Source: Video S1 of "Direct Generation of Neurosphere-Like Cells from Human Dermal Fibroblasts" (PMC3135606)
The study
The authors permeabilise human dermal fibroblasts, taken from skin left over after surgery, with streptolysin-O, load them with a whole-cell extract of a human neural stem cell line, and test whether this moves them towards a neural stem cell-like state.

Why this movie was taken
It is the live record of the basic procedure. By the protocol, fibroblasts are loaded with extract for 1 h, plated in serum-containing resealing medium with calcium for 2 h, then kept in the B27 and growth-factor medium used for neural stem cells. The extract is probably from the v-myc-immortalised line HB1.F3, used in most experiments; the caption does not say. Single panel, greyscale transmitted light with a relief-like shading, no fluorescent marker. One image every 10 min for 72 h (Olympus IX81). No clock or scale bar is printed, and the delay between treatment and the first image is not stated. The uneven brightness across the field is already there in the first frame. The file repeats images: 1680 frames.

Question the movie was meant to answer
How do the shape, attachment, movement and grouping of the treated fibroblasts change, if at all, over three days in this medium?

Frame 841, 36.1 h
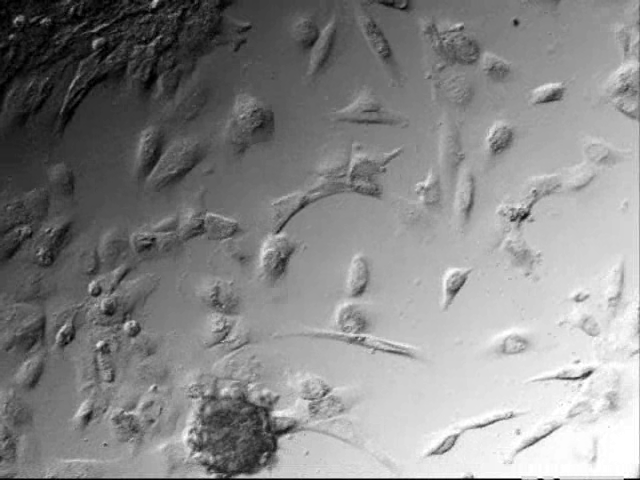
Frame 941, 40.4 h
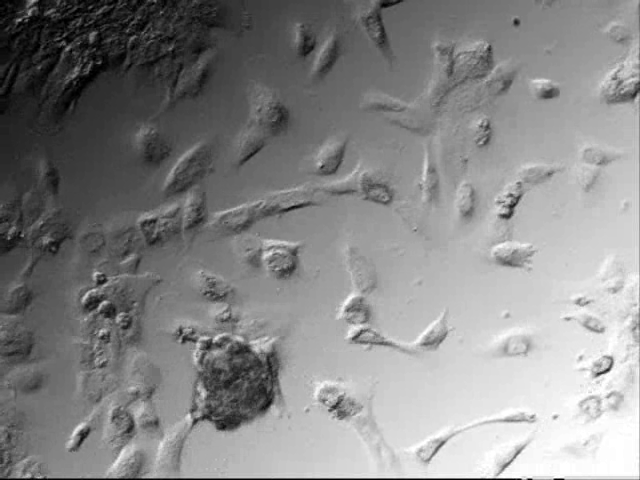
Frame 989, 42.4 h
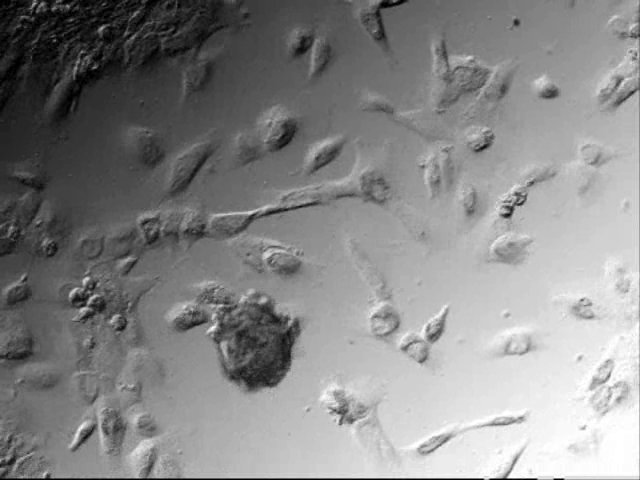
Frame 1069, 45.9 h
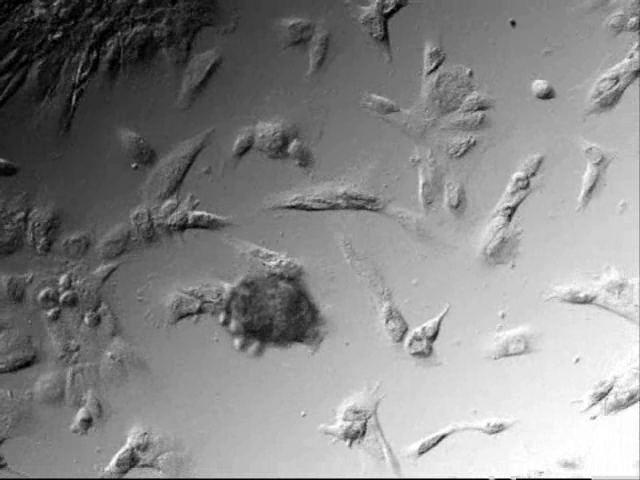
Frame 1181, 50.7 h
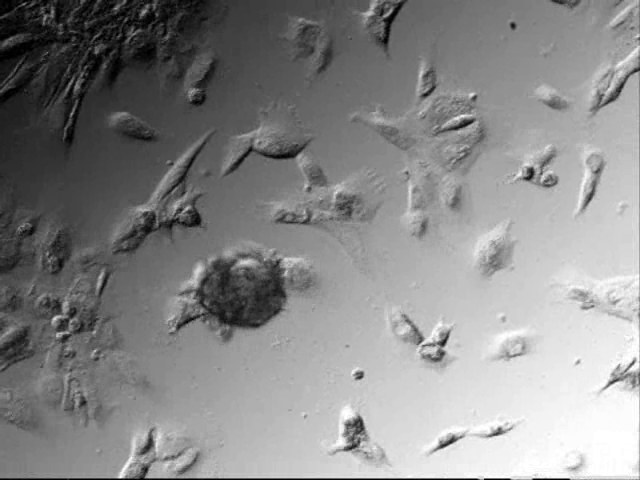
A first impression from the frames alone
A shell of rounded bodies develops around a core that does not grow. Frames: round bodies bulge from one side at 35-41 h, from the underside at about 45 h, and around much of the outline by 61.7-72.0 h, while the dark core does not enlarge. Established knowledge: fibroblast clusters can enter an inflammatory, growth-arrested and eventually death-associated programme called nemosis. Inference: the shell could be cells sorted outward because they adhere weakly, cells being shed, or blebs. It would be a visible outcome of clustering that does not require reprogramming.

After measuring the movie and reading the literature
Rounded bodies on a fibroblast cluster that turns
In one cluster of treated skin fibroblasts, lasting round bodies sit on the surface while the core does not grow, and much of their apparent spread comes from the cluster turning as it comes loose, with no measured increase in how much of the rim they cover.

This concerns one aggregate in one movie. The tests that would settle its meaning, namely viability, nuclear and adhesion labels and an extract-free movie, cannot be run.

In the first 10 h a sheet of treated fibroblasts retracts into a mound. By 35 h it is a compact, tethered aggregate with round bodies along its upper and left sides. The bodies are real: about half the rim directions differ from their surroundings, against a median of 9% for a blank disc. The core does not enlarge; its projected area ends 6% below the start, with a low 11% below, while it darkens. Compaction is a reasonable inference, although volume was not measured.

A steadily developing shell is not supported. Rim coverage is 0.53 at 35-41 h and 0.47 at 69-72 h, and crude counts show no trend. Early tethers inflate the first values, so a modest rise remains possible. What changes most clearly is position. Between 43.0 and 45.6 h, 7 of the 9 trackable rim features turn together by 52-63 degrees, carrying bodies from the left side to the underside. At 57-60 h, 9 of 11 turn back by 16-31 degrees. Only 9 of 20 and 11 of 17 detected features could be tracked, so new bodies are not excluded.

At the left rim a granular film is followed by round bodies at 58-62 h. This is one event, and it overlaps the second turn, so rounding in place is only a possibility. Of 15 features at 64.8 h, 7 were followed for 7 h. Such persistence disfavours ordinary transient blebs. Most bodies look smaller than the two free rounded cells measured, and none shows a nucleus, so small cells, dying cells and fragments all remain open. One pale swollen sphere and one fragmenting tether suggest some death. No body was seen to come out of the core, so sorting has no positive evidence.

Nemosis cannot be judged from shape: its markers vary between normal strains, and skin myofibroblast spheroids can compact without COX-2 protein or triggered death.

The source text never describes the bodies, but both normal-extract spheres in Fig S3 and one of two in Fig S5 show them. What remains new is a small time course of an ordinary-looking fringe on a turning, contracting aggregate.

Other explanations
1. Dying cells, stalled blebs or fragments (about 35%, overlapping with the best guess). For: small size, granular look; 1 pale smooth sphere of about 22 px from about 66-67 h; 1 tether breaking up at 61-62 h; textured field area falls from 0.467 at 35 h to 0.352 at 72 h, which fits cell loss but does not prove it; 'substantial cell loss' in the text. Against: only 1 body was noticed separating (about 67 h) and it stayed nearby; many persist. No death marker.
2. Nemosis as the specific programme (10% or less). For: COX-2 by 48 h in one normal skin strain's spheroids. Against: the other normal strain did not induce it; skin myofibroblast spheroids showed no triggered apoptosis, necrosis or COX-2 protein; the described outcome is decomposition, whereas this core stays compact. Shape cannot test it.
3. Outward sorting (about 5%): 0 bodies were seen to leave the core; no adhesion data.
4. Proliferating neural-like surface cells (under 5%): no division was noticed at the rim, without a systematic search; few BrdU-positive nuclei in Fig S4, although some lie at the sphere edge.
5. Turning or focus as the whole explanation of the change (about 25%): turning accounts for the 45 h step and possibly the 57-62 h step, but not for the existence of bodies.

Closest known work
Nearest opened: PMC3135606 (source, whole text): same kind of spheres, rim bodies visible in S3 and S5. What is left as new is only their time course in one aggregate: persistent bodies, two turns, no measured rise in coverage.
PMC5511858 (opened at passages): human skin myofibroblast spheroids; volume decreases slightly after 96 h by compaction, no triggered apoptosis, necrosis or COX-2 protein, no Ki-67 after 72 h. Same: non-growing compact fibroblast aggregate. Differs: agarose wells, serum medium, no extract, no surface bodies in passages read.
PMC2730537 (opened at passages): nemosis markers vary between fibroblast strains; molecular readouts, no shell in passages read.
PMC5703604 (opened at passages): acid-stressed dermal fibroblasts form spheroids in precursor culture within days, without neural extract; no surface description in passages read.
PMC12561703 (opened at passages): thawed sheep fibroblast spheroids have uneven edges with material loss and more dead cells; different injury.
PMC7787963 (abstract only): fibroblast aggregation depends on motility and N-cadherin; no shell in the abstract.

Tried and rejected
The polar script of a check and the first tracking script of a check returned nothing and were rewritten. The occupancy measure of a check saturated at 0.94-0.98 because the core edge leaked into the ring; replaced in a check with a masked core and blank control. Blob diameters from a check are unused (they sit near the filter's smallest scale). Summed rotation after 46 h in a check missed the +16 to +31 degree turn at 57-60 h because tether and bodies move oppositely; individual tracks replace it. My earlier stronger reading, that bodies rounded up in place on the left rim, is narrowed because of that turn. Searches for shells, shedding or blebbing on fibroblast spheroids gave no direct description; absence there is weak evidence.

